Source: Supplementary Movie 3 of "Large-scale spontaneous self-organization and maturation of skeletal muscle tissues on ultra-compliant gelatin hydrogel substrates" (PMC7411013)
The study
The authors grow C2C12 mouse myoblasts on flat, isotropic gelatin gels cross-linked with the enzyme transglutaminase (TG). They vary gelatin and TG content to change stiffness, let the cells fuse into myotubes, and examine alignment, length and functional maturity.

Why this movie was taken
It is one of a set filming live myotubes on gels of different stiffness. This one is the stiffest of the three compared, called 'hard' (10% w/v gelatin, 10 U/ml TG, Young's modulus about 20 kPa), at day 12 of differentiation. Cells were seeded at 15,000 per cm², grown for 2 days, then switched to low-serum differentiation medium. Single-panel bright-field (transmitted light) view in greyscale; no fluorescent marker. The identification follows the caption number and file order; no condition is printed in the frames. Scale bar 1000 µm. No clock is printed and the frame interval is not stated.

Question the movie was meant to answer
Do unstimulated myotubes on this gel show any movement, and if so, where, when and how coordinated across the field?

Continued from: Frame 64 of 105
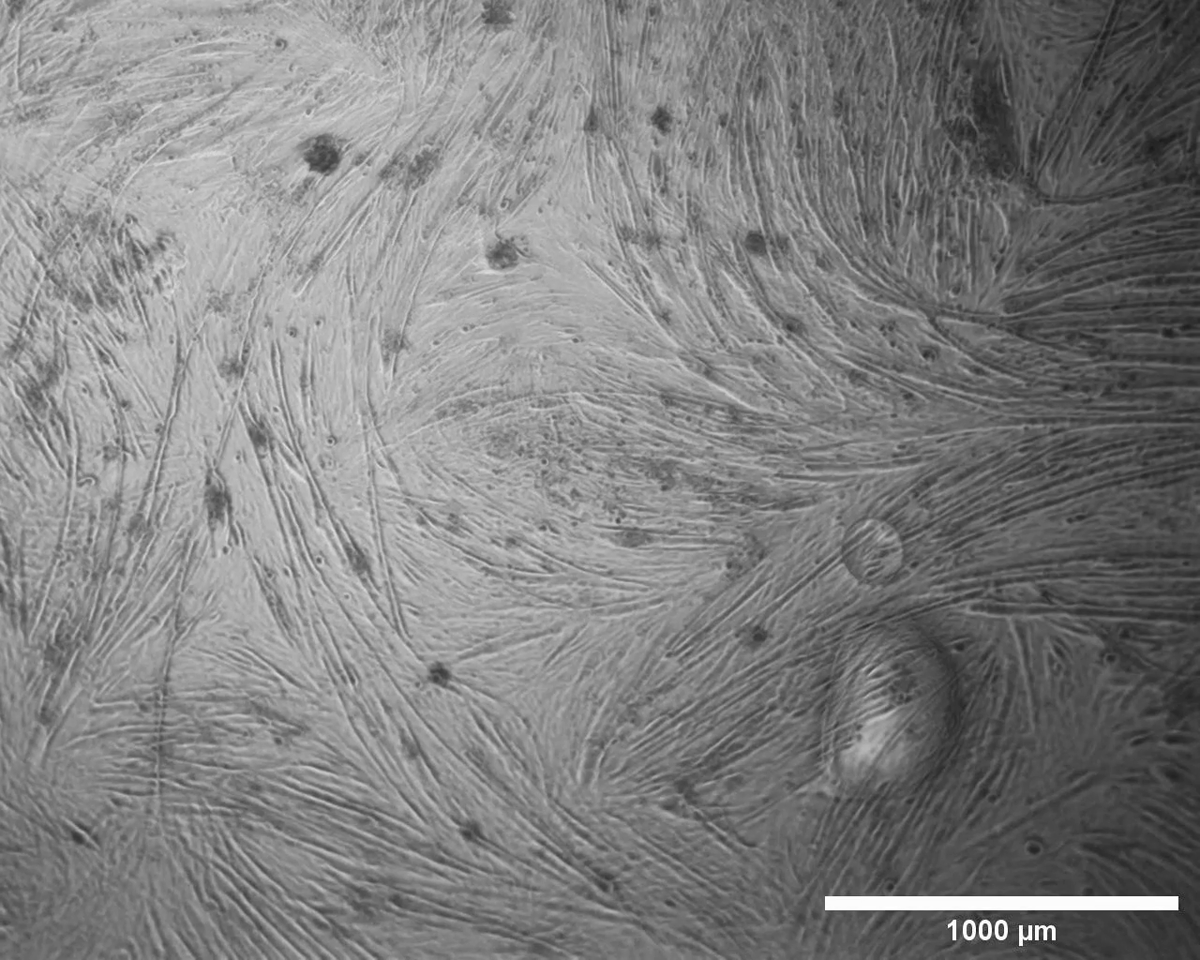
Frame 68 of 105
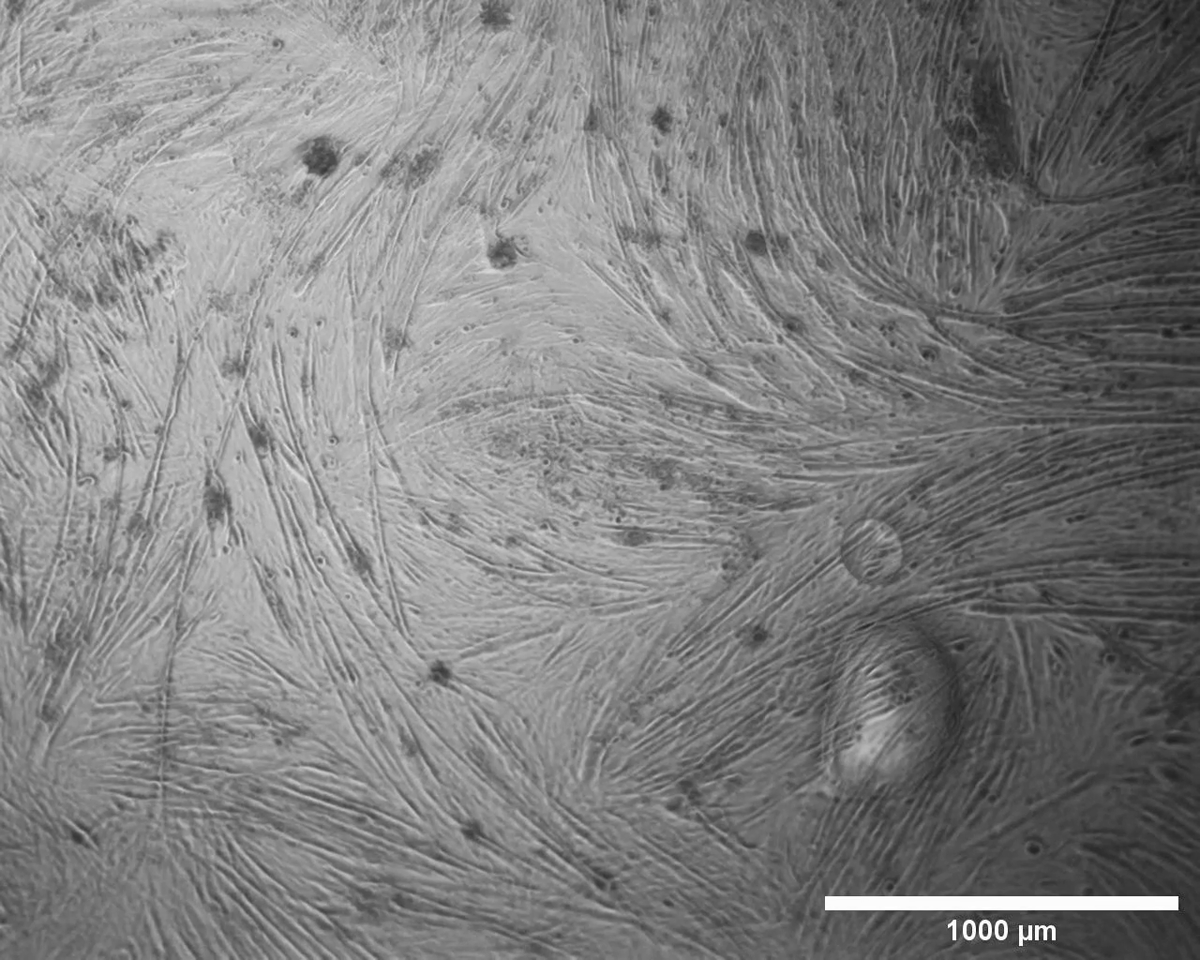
The sheet contracts twice in close succession, at frames 65 and 68, relaxing almost fully at frame 67. Both beats shorten the swirl by about 16 µm, and frame 68 catches the second: the long, isolated process is about 9 µm nearer the dense bundles and the large dark clump about 9 µm from rest the other way.

The second beat is as large in the swirl as the first although only three frames separate them, so its myotubes seem to recover quickly enough to twitch fully again. The far tract follows the first beat at frame 66 and is being tugged toward the swirl at frame 68, before its own delayed movement would be due. The two ends of the swirl approach each other each time, so the myotubes between them generate the force; the large clump and the process are mainly markers of that pull.

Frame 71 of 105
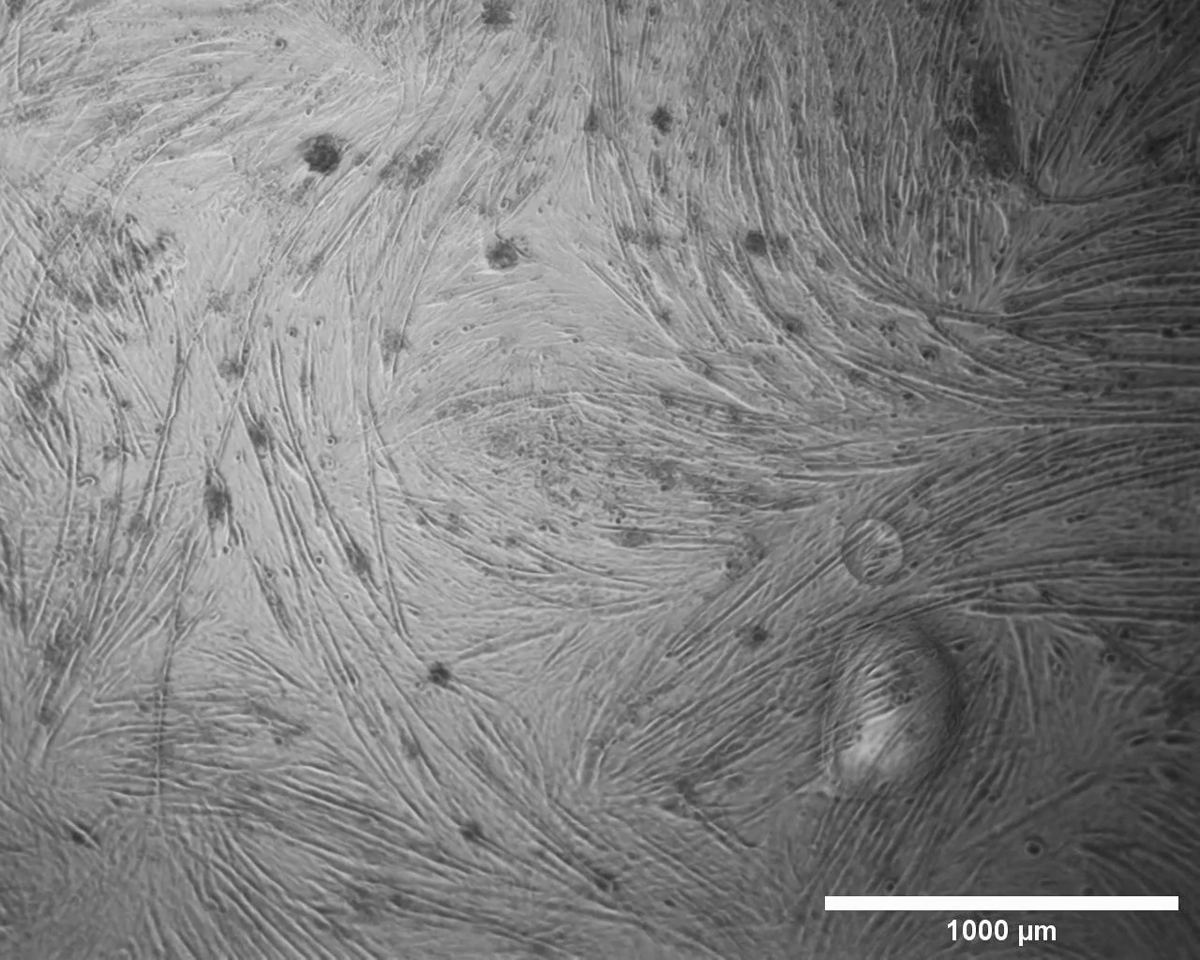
The myotube sheet relaxes in a staggered way after the contraction at frame 68. At frame 69 the swirl has already recovered almost half its shortening, while the long, isolated process and the cells near it are at or just past their greatest displacement, about 10 µm. The far common tract also makes its delayed 3 µm movement then. All are close to rest by frame 71.

The beat therefore peaks first in the swirl and around the large dark clump, later in the isolated-process end and the far tract. A rigid tilt or wobble of the gel would move these parts in step, so the different timing points to separate groups of myotubes activated in sequence. The clump on the thin myotube moves only about 3 µm, as expected between opposing pulls.

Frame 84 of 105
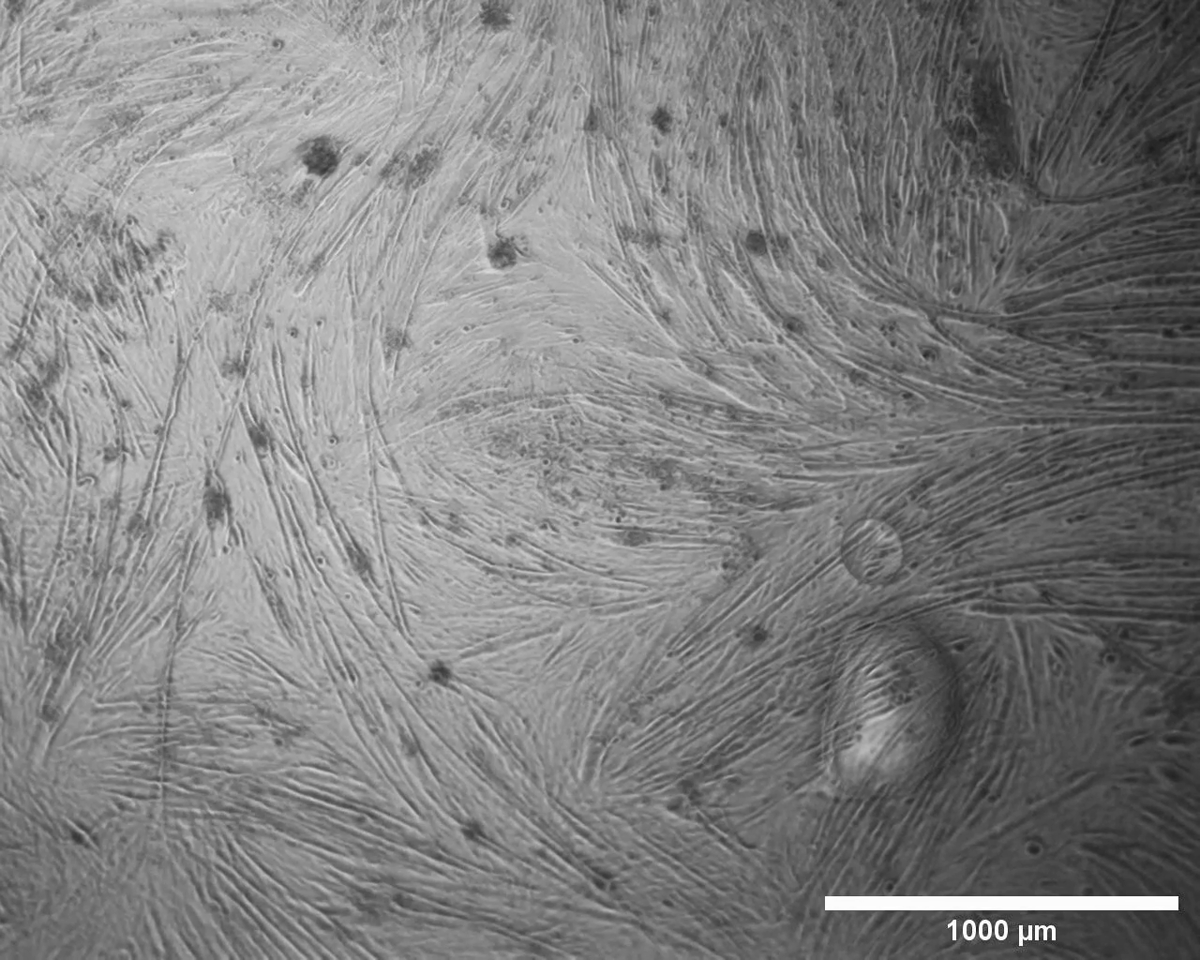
The sheet beats at frame 72, rests through frames 75-77, then contracts at frames 78, 80 and 83-84, and frame 84 catches it shortened. The large dark clump is then about 9 µm and the long, isolated process about 10 µm from rest.

Frames 78 and 80 are a close pair. The swirl shortens by about 15 µm, recovers less than a third, and shortens to about the same length again, so the second trigger arrives before relaxation is complete. The two twitches partly fuse, but the second pulls no farther in the frames available. The far tract follows frame 78 with its delayed movement at frame 79, misses the second of the pair, and follows the later beat at frame 84. As at frame 44, it fails when triggers come close together, which fits a refractory or weak connection at the junction. Rest followed by a cluster shows again that pacing is irregular.

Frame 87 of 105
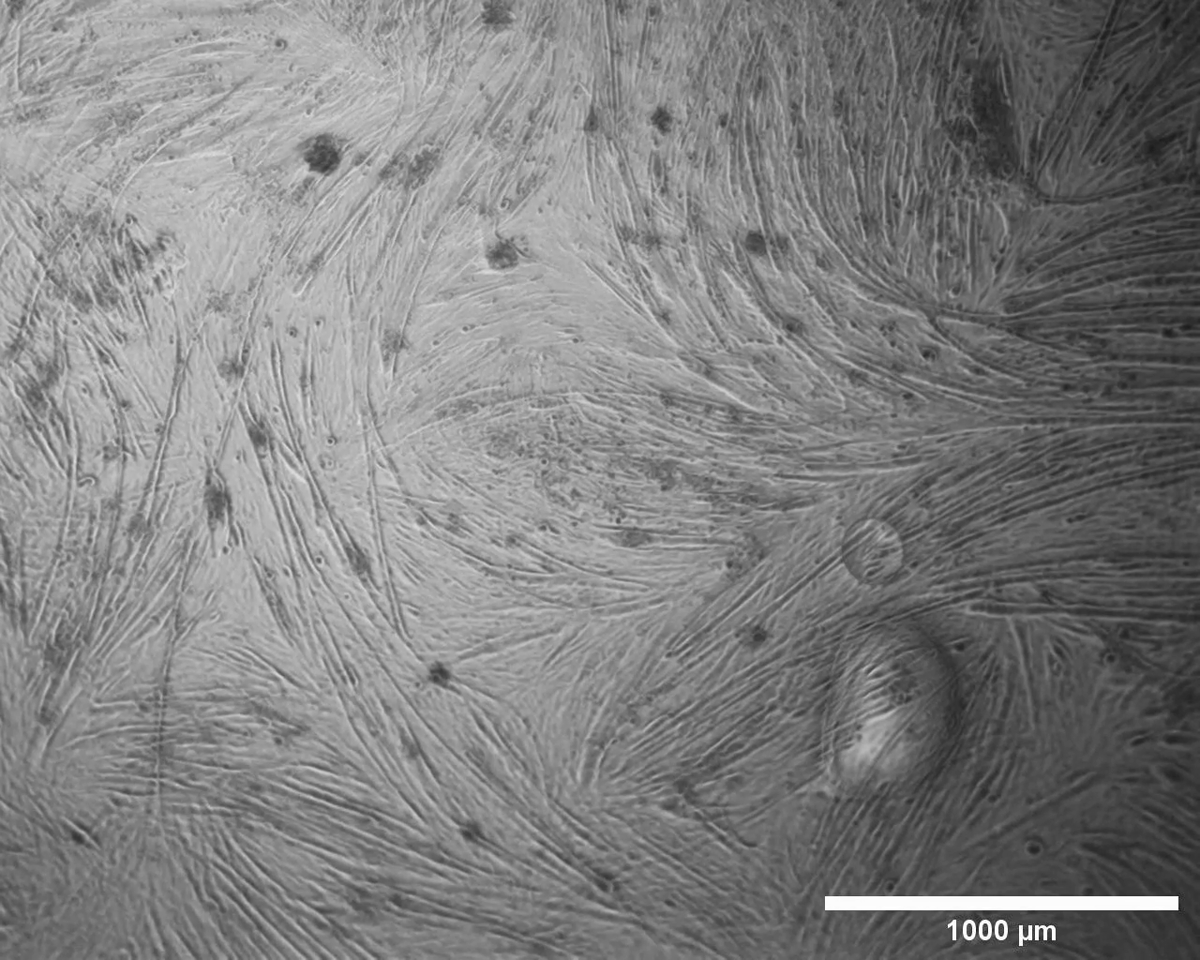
The myotube sheet relaxes after the contraction at frames 83-84. The swirl recovers all but about 4 µm of its shortening by frame 85, while the long, isolated process still holds about 8 µm and returns mainly between frames 85 and 86. The large dark clump moves about 9 µm back, and all are at rest by frame 87.

The swirl and the isolated-process end relax in the same order as after frame 68, so the sequence is reproducible and reflects how these myotubes are activated and loaded. As in earlier relaxations, recoil restores the original layout. The inner curved bundles give back about 2 µm and the outermost stay still, so the beat fades across the dense bundles and does not stop at a sharp edge.

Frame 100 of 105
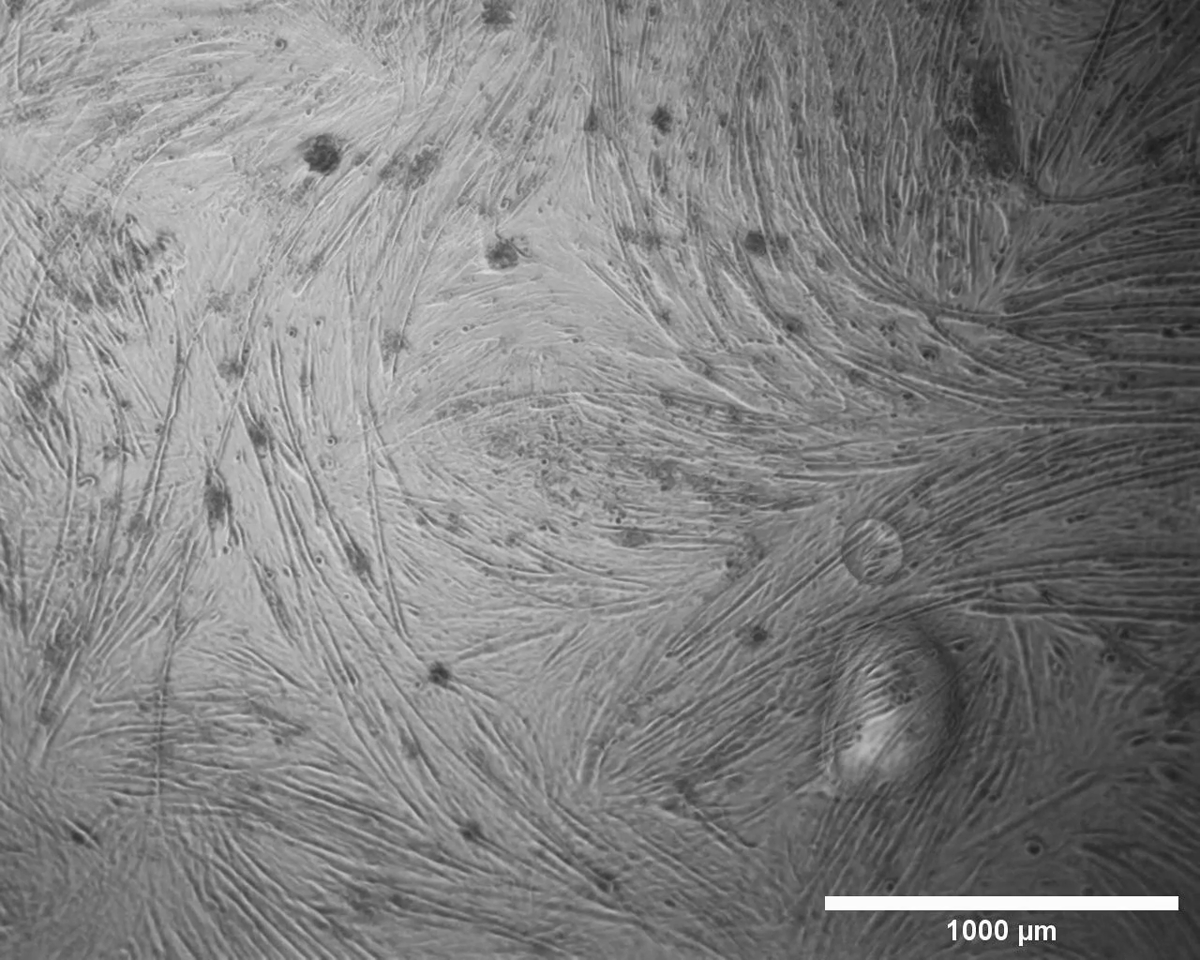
The sheet contracts three more times, at frames 88-89, 93-94 and 97-98, and frame 100 catches it relaxed. Each beat shortens the swirl by about 13-15 µm, with rest at frames 91-92 and at 96. The start and end of this interval look alike only because both fall between beats.

Frames 88, 93 and 97 catch beats as they begin, and in all three the cells around the large dark clump lead, followed by the swirl and then the isolated-process end. At frame 93, for example, the clump region is at about two-thirds of its full movement and the isolated-process end at about one-third, while the far tract is still being tugged toward the swirl. A consistent leading region suggests that the usual pacemaking myotubes lie near the clump or just outside the view, although the beat at frame 23 started elsewhere. The far tract follows all three beats, which are four or five frames apart.

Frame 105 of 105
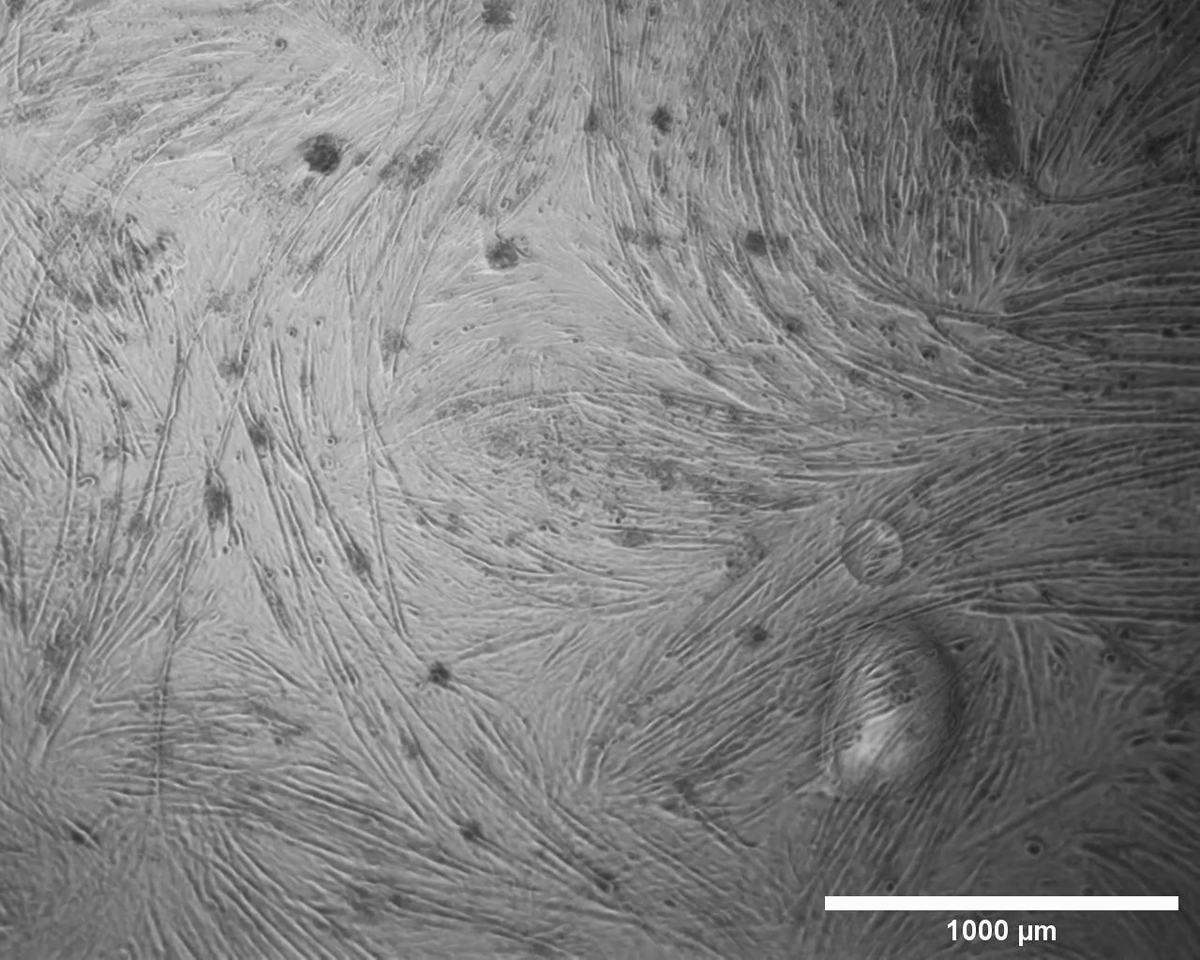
The myotube sheet contracts once more at frames 101-102, relaxes by frame 104 and ends the movie at rest between beats. The swirl shortens by about 15 µm, the large dark clump and the long, isolated process move about 8 and 10 µm, and the far common tract follows at frame 102.

Across the movie these day-12 myotubes beat about 25 times without stimulation, the first beat already under way at the start, every two to six frames and on average about every four. Excitation, calcium release and sarcomere shortening must therefore be working well enough to deform a gel of about 20 kPa, although calcium and sarcomeres are not seen. Beats involve most of the sparser side and the swirl together, start most often near the large dark clump, and reach the far tract late and not always. The outer curved bundles hardly move, and whether they are inactive or restrained is unknown. The actual rate cannot be given because the frame interval is unknown.

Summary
C2C12 myotubes at day 12 form a near-confluent, locally aligned sheet that contracts spontaneously from the first frame to the last. About 25 beats occur, two to six frames apart and about four on average. Each shortens the tissue mostly within one frame and relaxes over two or three, back to the same resting layout. The two ends of the central swirl, about 1.1 mm apart, approach by about 13-16 µm (1-1.5%). The large dark clump moves about 7-9 µm and the long, isolated process about 8-11 µm the other way. Approaching ends, staggered timing and a motionless far corner rule out stage drift or a simple gel wobble. The likely chain is spontaneous depolarisation or calcium release, myosin shortening, then elastic recoil of gel and neighbours. Only movement is seen, not calcium or voltage.

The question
Yes, unstimulated myotubes on this stiff gel move. Displacement exceeds 2 µm over a little more than half of the field: the sparser side, the swirl and the base of the common tract. The inner curved bundles move about 2 µm and the outermost almost nothing. Movement runs throughout, with irregular intervals and brief rests such as frames 8-10, 58-60 and 75-77. Coordination is strong but not perfectly simultaneous: nearly all the moving regions take part in every beat. When a beat is caught at its onset, cells near the large dark clump usually lead (frames 31, 43, 93) and the isolated-process end and far tract come later; at frame 23 the isolated-process end led. Beats per second cannot be given without the frame interval.

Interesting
The far tract behaves like a separate, follower group. It is first tugged toward the swirl, then moves about 3 µm the other way up to a frame later, and it misses the beats at frames 44 and 80, which came soon after another beat. I am confident of the delay and the misses, less so of the cause. Refractory myotubes or a weak junction are likely; fast voltage or calcium imaging across the junction could decide.

Beats cover millimetres although differentiating myotubes lose connexin 43 (PMC1513252). Cultured rat myotubes can be electrically interconnected (PMC5095645), and aneural mouse cultures synchronise with waves from different starting points (PMC6190753). The same may happen here, but mechanical triggering is possible. Gap-junction block, sodium-channel block and a myosin inhibitor with calcium imaging would separate these.

Displacement is far smaller here than on the two other gels filmed at day 12, where the largest beats move cells roughly 100 µm. A stiffer gel yields less to a given force, so this does not show weaker myotubes; traction microscopy could compare force. The outer dense bundles may be inactive or restrained, which pacing with calcium imaging could test.

